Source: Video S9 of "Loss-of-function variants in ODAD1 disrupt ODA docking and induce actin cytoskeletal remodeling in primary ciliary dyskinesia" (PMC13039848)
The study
The authors study patients with primary ciliary dyskinesia (PCD), an inherited disorder of motile cilia, who carry variants in ODAD1. This gene encodes a part of the complex that docks outer dynein arms, the motors of motile cilia, onto the ciliary microtubules. They examine patients' airway cells and cultures grown from them.

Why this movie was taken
It belongs to a set of high-speed recordings of freshly collected nasal epithelial cells, one healthy control (Video S1) and several patients (Videos S2 to S9). This one is patient PCD-9, compound heterozygous for the ODAD1 variants c.487-2A>C and c.-41-2A>C. Cells were brushed from the nose, suspended in M199 medium and filmed within 3 h at 37 °C. Single panel, transmitted light (DIC according to the methods), no fluorescent marker, 60x objective. Mucus and debris may be present. Recordings were made at 255 frames per second; the file has 193 frames, no printed clock, and its playback timing is not stated. Scale bar 20 µm.

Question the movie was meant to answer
How, if at all, do the cilia on this patient's nasal cells move?

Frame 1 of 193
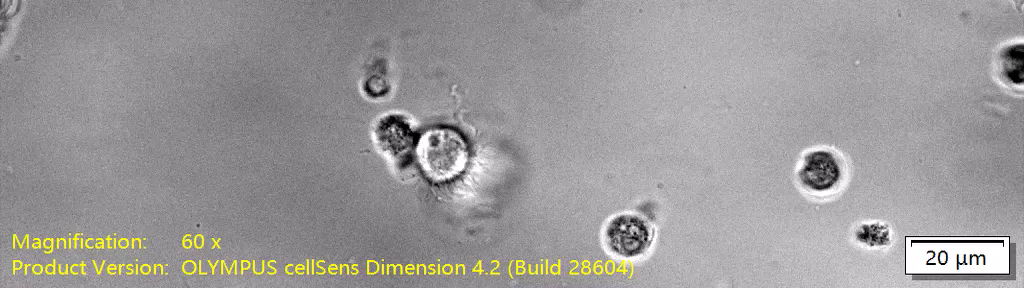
The central cell is a ciliated nasal epithelial cell, brushed out of its sheet and rounded into a ball about 11 µm across. It still carries a tuft of cilia several micrometres long on one side, presumably its former apical surface, so this patient's cells can build and extend cilia. A granular cell adheres to its opposite side. The scattered dark, round cells show no clear cilia and are probably leukocytes or damaged epithelial cells.

In a healthy airway, each multiciliated cell beats its cilia roughly 10 to 15 times a second near body temperature, pushing mucus toward the throat. Outer dynein arms supply much of the power and set the beat frequency, while inner arms mainly shape the bend. ODAD1 belongs to the complex that anchors outer arms to the doublet microtubules. Losing it typically strips those arms from the axoneme without preventing ciliary growth, leaving cilia immotile or only weakly twitching.

The movie tests whether this tuft can still bend and recover. At 255 frames per second, 193 frames would cover about 0.76 s, enough for several normal beats. The cilia now splay outward, blurred toward their tips, but one frame cannot separate motion from defocus or overlap.

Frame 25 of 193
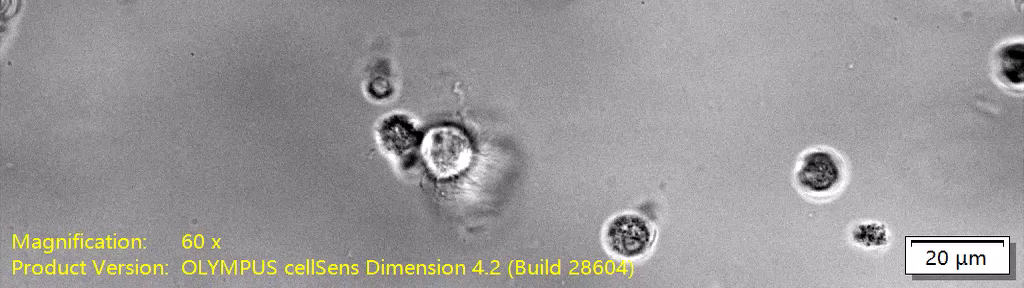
The cilia on this cell are moving, so at least some of their dynein motors are still working. Over these 24 frames (about 94 ms if played at the recording rate), the tuft keeps changing shape. Its bright outer mass shifts sideways along the apical side, then partly back. At the flank nearest the granular cell, short curved cilia change angle from one view to the next. The ciliated cell glides about 1.5 µm sideways along its apical side, away from that flank, until about frame 23, then turns back. Its attached neighbour follows by about half as much. Distant cells drift less, in differing directions and without that reversal. The cilia therefore probably cause the glide, although local flow could contribute.

The bases stay comparatively legible and no wide whole-tuft sweep stands out during the glide, which would fit a limited or slow stroke, but the blurred tips make amplitude uncertain. Inner arms alone can sometimes drive weak bending. Alternatively, these splice-site variants may allow some functional ODAD1, and so some outer arms, to remain, as reported for other ODAD1 splice variants (PMC10651219, PMC8835943). The movie cannot separate these, and this interval is too short to establish a beat frequency.

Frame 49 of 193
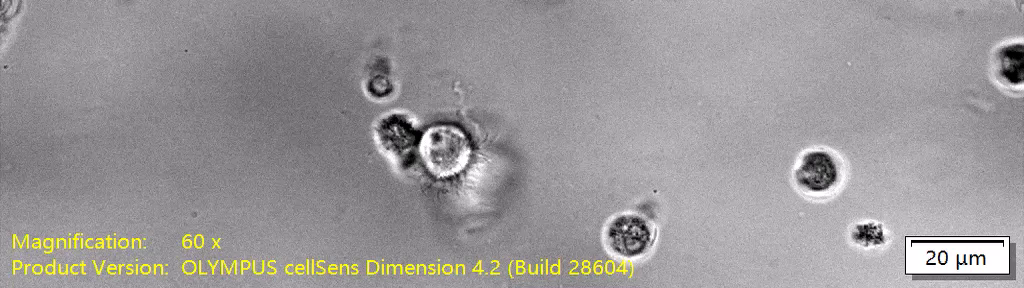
The cilia deliver a fast kick that throws the whole cell sideways, then slowly reset. Between about frames 23 and 28 (20 ms at the recording rate) the ciliated cell jumps about 1.8 µm along its apical side, toward the flank nearest the granular cell. It then creeps about 1.4 µm back by frame 51's approach, having regained most of that distance by now. The attached neighbour makes smaller moves in step, while distant cells only drift slowly. A sudden jump with a gradual return argues against the steady flow I allowed for earlier and fits a loose cell pushed by a shared stroke of its own cilia.

Cilia on the flank nearest the granular cell look extended, then short with dark dots at their tips, then splayed outward again. They are probably bending partly out of the focal plane, so stroke size is uncertain and my "limited stroke" reading should be held loosely. By the end, separate fine cilia also show at the tuft's opposite edge.

Neighbouring cilia point in different directions, with no clear travelling wave. That could mean poor coordination, but a rounded surface splays its cilia anyway. At the recording rate, 94 ms is about one healthy beat, too little for a frequency.

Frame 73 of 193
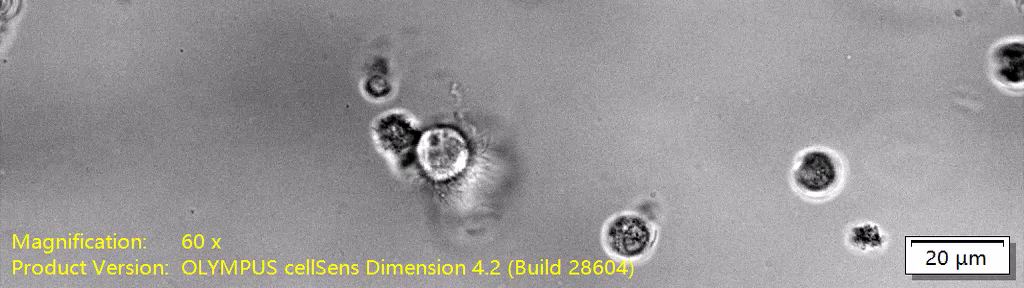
The cilia deliver a second, stronger kick in the same direction as the first. The ciliated cell jumps about 2.4 µm sideways along its apical side, toward the flank nearest the granular cell, between about frames 52 and 57 (20 ms at the recording rate). It then creeps about two thirds of the way back over the next 16, slowing as it goes. The attached neighbour and the small cell beside it move by 1.2 to 1.4 µm too, perhaps through fluid drag or mucus, while distant cells barely move.

At this scale viscosity cancels inertia, so the jump needs active force. It probably reflects a fast effective stroke by many cilia together, which weakens my "limited stroke" and poor-coordination readings. The slow return could be recovery strokes or an elastic tether. Flank cilia look short during the jump, then splay out again.

This kick follows the previous one by about 28 frames, or very tentatively 9 per second, near the 10 per second average of one healthy nasal series (PMC7545929). One interval cannot establish a rhythm. Residual outer arms would fit, but motility alone cannot show them.

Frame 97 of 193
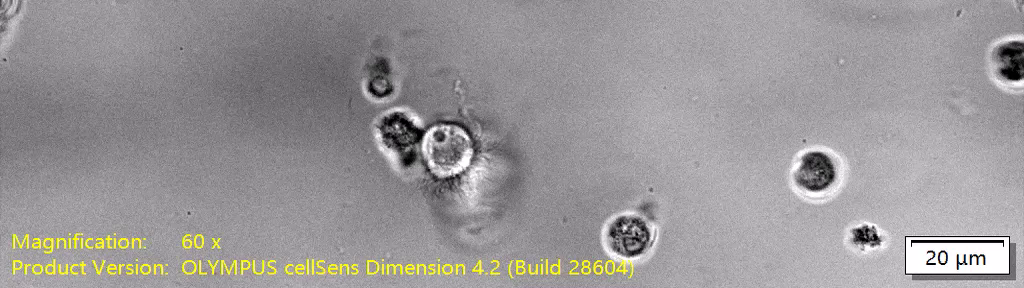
The cilia keep bending, but they deliver no third kick. From the single earlier gap one was due in this interval, about 94 ms at the recording rate. Instead the ciliated cell creeps about 1.2 µm away from its last jump, in small steps with no sudden reversal. The attached neighbour follows by about half as much, while distant cells stay put.

The 9 per second I drew from one gap was therefore premature: about 40 frames have passed since the last jump ended, so the kicks are slower than about 6 per second or irregular. That weakens the case for near-healthy beating, although a kick marks cilia pulling together, and individual cilia may beat between kicks.

Flank cilia near the granular cell blur, curve sideways and then spread into a fan of fine, legible shafts, suggesting gradual bending. The creep probably reflects slow recovery strokes or a relaxing mucus tether. Sluggish or intermittent motility would fit reduced outer-arm function, but does not prove it.

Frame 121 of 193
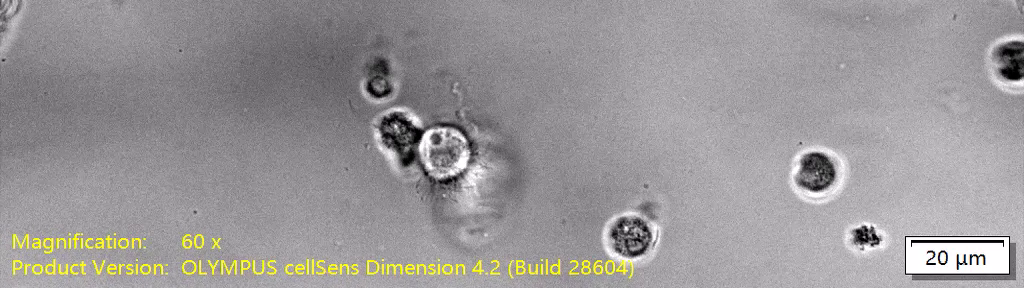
The cilia deliver a third kick, so they had not stalled. Between about frames 99 and 104 (20 ms at the recording rate), the ciliated cell jumps roughly 2.1 µm toward the flank nearest the granular cell, the same direction as the first two kicks. It recoils within the next few frames, then slows, ending about 0.7 µm short of its starting point. The attached neighbour follows by about half as much, while distant cells hardly move.

Flank cilia shorten into dark dots at the jump, then extend as fine, curved shafts, as after the second kick. This repetition suggests one fast, shared effective stroke followed by slow recovery, with the cell pushed the opposite way. The creep I called intermittent motility was probably part of that cycle.

The gap from the second kick is about 48 frames, roughly 5 per second, against 28 frames for the first gap. In the study's healthy control recording, cilia repeat about every 42 to 46 file frames, roughly 6 per second if the same frame rate applies. This gap is thus not clearly slow by that standard; what stands out is that the timing is uneven.

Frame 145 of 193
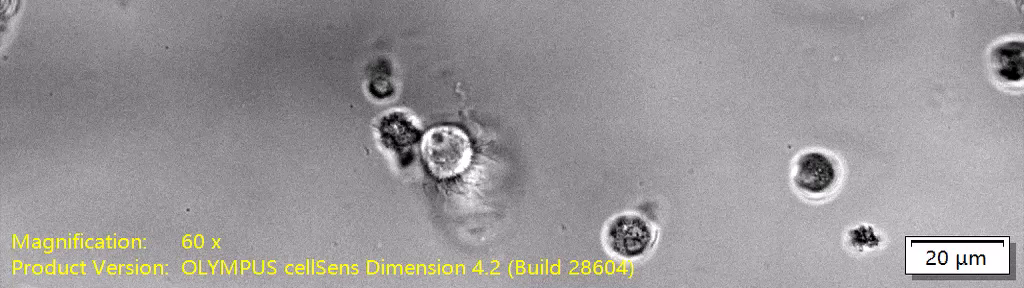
The cilia nudge the cell once more, weakly, then return to the slow part of their cycle. Between frames 121 and 125 the ciliated cell moves about 0.5 µm toward the flank nearest the granular cell, roughly a quarter of the third kick, about 21 frames after it. Flank cilia look faint and short during the nudge, then spread as long, curved shafts, so this was probably a partial shared stroke. The cell then creeps about 1.1 µm away from that flank by about frame 136 and holds nearly still. The attached neighbour barely moves, and distant cells shift only slightly.

No strong kick comes within 40 frames of the last. The tuft therefore seems to stroke with variable strength: a stroke shared by fewer cilia, or less well timed, would move the cell less.

The flank cilia end shorter and denser as the cell stops, perhaps nearing the end of recovery. The strong kick took about 20 ms at the recording rate, while this reset lasts about twice as long. Healthy cilia also recover more slowly than they strike, and a mucus tether could slow the return, so the slow reset alone does not show weakened outer-arm drive.

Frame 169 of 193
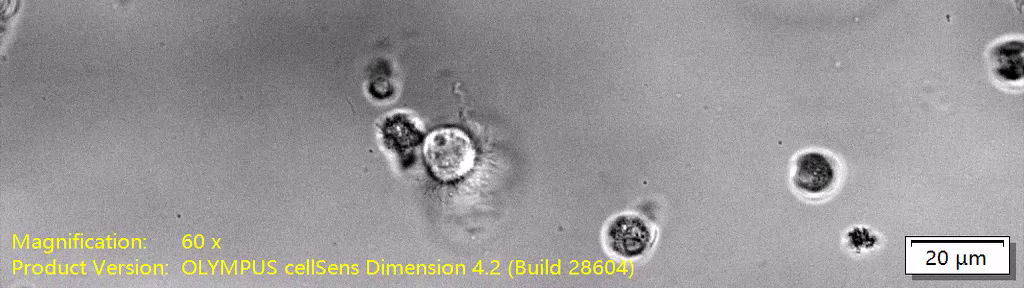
The cilia keep bending and give a second weak nudge, but a fourth strong kick does not come. Between frames 145 and 148 the ciliated cell moves about 0.4 µm toward the flank nearest the granular cell, some 23 frames after the previous nudge, and drifts back over the next ten frames. The last strong kick was about 65 frames ago, 250 ms at the recording rate, so strong kicks come irregularly.

The flank cilia still change posture. They go from short and dense to long, curved shafts by frames 153 to 157, fan out, then look short and dotted again by frame 169. At frames 161 to 166 the cell shifts about 0.8 µm away from that flank, opposite to a kick, and its neighbour follows slightly.

Cilia may thus bend without pulling together hard enough to throw the cell, so strong kicks undercount the tuft's activity and probably its individual beats. Weak or poorly synchronized strokes would fit reduced outer-arm drive, but mucus load or loss of the epithelial sheet could also disrupt coordination.

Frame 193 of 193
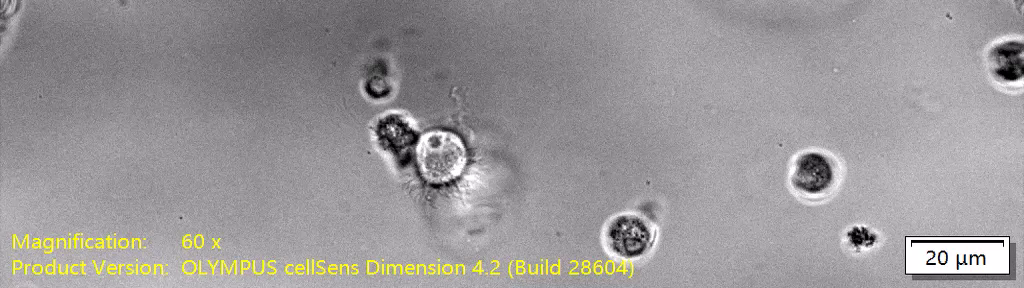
The cilia deliver a fourth strong kick, the largest shared stroke so far. The ciliated cell jumps about 3.3 µm toward the flank nearest the granular cell between frames 172 and 179 (about 27 ms at the recording rate), as in the previous kicks, then creeps back about half that distance by the end. The granular neighbour and the small cell beside it are displaced by about 1.8 and 1.3 µm and recover roughly 40%, while distant cells stay put. Flank cilia are compact and dark at the jump, then open into a fan, again suggesting a fast stroke and slow reset.

The gap since the third strong kick is about 73 frames, 3.5 per second, and successive gaps have lengthened, but weak nudges fell inside this last one. No single frequency describes this tuft. These cilia are motile, but their shared strokes vary in strength and timing. Partial loss of outer-arm drive would fit, though mucus load and detachment could contribute, and motion alone cannot show which arms remain.

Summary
An airway cell bends its cilia with axonemal dyneins: outer arms supply much of the power, while inner arms mainly shape the bend. Because this patient's ciliated cell floats loose, its cilia push the cell body as well as the fluid. Times assume playback at the recorded 255 frames per second, so the movie lasts about 0.76 s.

The cilia changed posture throughout. Four strong kicks of about 1.8, 2.4, 2.1 and 3.3 µm came at about 0.10, 0.21, 0.40 and 0.69 s, each lasting 20 to 27 ms and all toward the flank beside the granular cell. Two weak nudges of 0.4 to 0.5 µm in the same direction fell between the last two. Slower return followed each strong kick. Flank cilia shortened during several of these jumps, then fanned out, probably a shared stroke and recovery.

Gaps between strong kicks were about 28, 48 and 73 frames, or 9, 5 and 3.5 per second. Two far cells drifted slowly by about 1.6 and 2.4 µm over the movie. Background flow may explain that, but not the sudden jumps.

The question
This patient's nasal cilia move: they bend repeatedly and sometimes pull together hard enough to displace the cell. The movie answers the question partly. Motility is clear from the changing flank cilia throughout and from the jumps at frames 23 to 28, 52 to 57, 99 to 104 and 172 to 179. By contrast, cilia on a lone cell from patient PCD-1 nearly keep one posture throughout their recording.

The shared strokes are irregular in strength and timing. Whether they are slow is less certain. Healthy nasal cilia average about 10 beats per second in one series (PMC7545929), but the study's own control cilia repeat regularly only about 6 times per second if its file runs at the same frame rate. If files were exported at different rates, the two cannot be compared. Kicks may also undercount individual beats. Blurred tips hide the stroke's amplitude and shape. With one detached ciliated cell and under a second of recording, the movie cannot establish the patient's typical beating or show whether outer arms are missing.

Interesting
1. Strong kicks and nudges together are spaced about 28, 48, 21, 24 and 28 frames apart, and 48 is about twice 24. The tuft may stroke roughly every 25 frames, with some strokes weak or missed, through weak motors, mucus load or lost epithelial support. This is a guess: tuft postures recur only faintly at that spacing. Longer, closer recordings tracking single cilia, in intact patient and control sheets, would test it.

2. The cell was thrown the same way every time and returned slowly. A shared stroke direction could explain the jump; slow recovery strokes or an elastic mucus tether could explain the return. I am confident of the asymmetry, unsure of the mechanism. Mucolytic washing and bead tracking could separate these.

3. Cilia this active suggest that some useful dynein drive survives, either from inner arms alone or from outer arms docked by residual or altered ODAD1. There is precedent: a different ODAD1 splice variant left a truncated protein, some outer arms and coordinated beating at 6 rather than 16 per second (PMC8835943). For this patient it remains a guess. Transcript analysis, outer-arm dynein (DNAH5) immunostaining and electron microscopy, with restoration of ODAD1 in cultured cells, would distinguish them.

